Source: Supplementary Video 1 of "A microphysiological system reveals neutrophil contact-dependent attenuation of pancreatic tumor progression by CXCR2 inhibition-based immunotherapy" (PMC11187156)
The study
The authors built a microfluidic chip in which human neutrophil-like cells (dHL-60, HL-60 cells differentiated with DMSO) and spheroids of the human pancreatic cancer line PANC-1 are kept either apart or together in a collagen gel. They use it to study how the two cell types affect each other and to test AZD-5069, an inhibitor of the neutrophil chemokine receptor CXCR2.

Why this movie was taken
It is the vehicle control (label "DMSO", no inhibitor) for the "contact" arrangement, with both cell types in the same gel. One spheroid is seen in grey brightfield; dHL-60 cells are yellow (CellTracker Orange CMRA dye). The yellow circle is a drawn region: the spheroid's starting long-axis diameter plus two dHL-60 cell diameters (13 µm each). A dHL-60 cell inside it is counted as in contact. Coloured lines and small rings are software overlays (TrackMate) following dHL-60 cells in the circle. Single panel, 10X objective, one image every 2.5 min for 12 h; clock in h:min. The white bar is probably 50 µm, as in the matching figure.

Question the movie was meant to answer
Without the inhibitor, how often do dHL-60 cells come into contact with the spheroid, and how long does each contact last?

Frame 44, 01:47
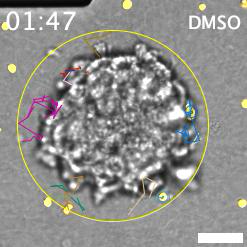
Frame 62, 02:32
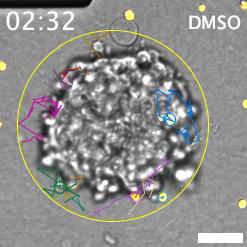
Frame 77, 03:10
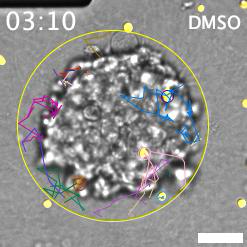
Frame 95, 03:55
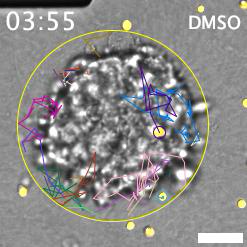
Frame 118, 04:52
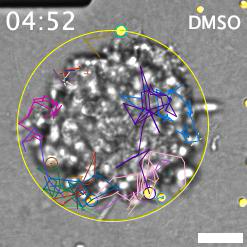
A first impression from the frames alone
A quiet dHL-60 cell may have been towed into contact by a tumour membrane structure rather than migrating there. Seen: the labelled cell above the tumour moves little beyond field drift for about two hours. A transparent sheet then grows from the upper rim and rounds into a sphere that lies against the cell. Between about 02:22 and 03:05 cell and sphere shift tumourward together by similar amounts, roughly 20 µm by eye. The cell stays round, slows again after 03:05, and is later counted as a contact for over seven hours. Inference: retraction of a tethered PANC-1 bleb or sheet could have pulled it in, so one of the longest contacts would be tumour capture rather than chemotaxis. Alternatives: the cell crawled and pushed the sphere, or the sphere belongs to the dHL-60 cell or to dying material.

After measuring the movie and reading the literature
Retracting tumour-side body appears to tow one neutrophil-like cell
In one event, a neutrophil-like cell that had sat still for two hours moved about 23 micrometres towards a tumour spheroid in step with a thin, clear body that was pulling back to the spheroid, so this one long 'contact' may have been largely delivered by the tumour instead of reached by crawling; what pulled it was not tested.

The movie was made to count how often, and for how long, neutrophil-like dHL-60 cells touch a PANC-1 spheroid. One of 43 counted contacts seems to have begun in an unusual way. This is a single event, and nothing in the movie tests what pulled the cell: there is no membrane marker, depth stack or perturbation.

A labelled cell sat outside the counting circle, essentially still from frame 21 to 49. From about frame 44 a thin, clear fan spread from the spheroid rim towards it. By frames 52-59 it was an outlined body on a stalk rooted in the spheroid; it then rounded to about 30 um and slid back to the rim. The cell, on its outer pole, moved 23 um inward in 30 min and nearly stopped when the body did.

The coupling is well supported. Sideways steps of cell and body correlate at 0.60 during the tow (n=12, p=0.019) and 0.77 afterwards (n=27). Five nearby rim patches do not follow the cell, and gel patches and reference cells stayed put. That excludes stage drift, gel contraction and rim sway.

The cause is less clear. I favour passive transport at about 55%: the cell was idle before, trailed the body, and moved at 0.9 um/min where moving cells reach about 3. Sideways, during the tow, the body tends to move first. But vertically the cell shifts no later than the far wall, vertical steps match weakly (0.20), and in frames 53-57 the two moved in opposite sideways directions. The cell also gained about 3 px on the wall, and made its last 6.5 um into the circle as the body faded. Later it shifted along the rim while round, so roundness does not prove passivity. Attached crawling keeps about 35%.

That the body is PANC-1 is inferred from its stalk, lack of dye and the authors' outlining of similar lobes (Fig. 4a). A second clear sheet did not carry this cell, and the inhibitor movie showed no event.

It matters for scoring because any cell inside the circle counts. This track lasts about 435 min. If entered as one unbroken track, which I could not verify, it is about 24% of this spheroid's 43 x 41.8 = 1,797 contact minutes. A different cell, inside the circle from the first frame to the last, would add 720 min; it was not towed.

The paper does not mention the event, and its 2-hourly figure misses it. The nearest published behaviour is spheroid protrusions pulling collagen inward (PMC10605924). I rate it a new case of a known kind.

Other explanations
(1) Touch-activated dHL-60 cell crawled on or behind the retreating body, staying attached: about 35%. For: no vertical lag, 3 px gain, slight elongation, final 6.5 um as the body faded; at frames 214-226 the same cell shifts about 25 px along the rim while still round, so roundness does not prove it passive. Against: two quiet hours first, slower than moving cells (0.9 against 3.1 um/min), near stop with the body, follows both sideways directions.
(2) Cell pushed the body inward: about 4%. The body is anchored by its stalk, and the left wall shifts from frames 53-56. The cell's early 1.4 px shift keeps this from zero.
(3) Bulk gel contraction or rim sway carried both: about 3%. Gel patches move 0-1 px and rim patches do not follow.
(4) Stage drift, focus or overlay artefact: under 2%.
(5) Overlap at different depths without contact: under 5%; it does not explain the sideways coupling.
On identity, separately: dHL-60-derived, dying or other non-PANC-1 material, about 15%. This would leave the towing but not the 'tumour' part.

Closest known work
Nearest opened: PMC10605924 (keyword passages). Cancer spheroid cells in collagen extend 30-100 um protrusions that extend and retract and pull collagen towards the spheroid by integrin and myosin II. Same: protrusions from a spheroid move outside material inward. Differs: cargo is collagen, slender arms, basement membrane present, mechanism tested. Left as new: a dHL-60 cell as apparent cargo, a broad clear body as the mover, and its being scored as an immune contact; one event, mechanism untested.
PMC8074759 (keyword passages): A549 finger-like exploratory protrusions cling together; tumour-tumour only.
PMC7828401, PMC7226329 (not opened; listing): nanotubes linking cells for molecular transfer.
PMC11187156 (source): same movie, event not described.
Seven searches gave no report of a tumour cell towing a neutrophil; they match only titles and abstracts of open papers.

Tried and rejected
Automatic ring fitting failed from frame 65 and was discarded. A first wall tracker crashed. The replacement uses hand-placed seeds with measured minima within 3.5 px, so the walls are not fully independent of the eye. Vertical r=0.99 rejected as proof (shared trend). 'Body leads throughout' rejected: only sideways during the tow. Shape as a test of crawling rejected. The second sheet as a repeat rejected.

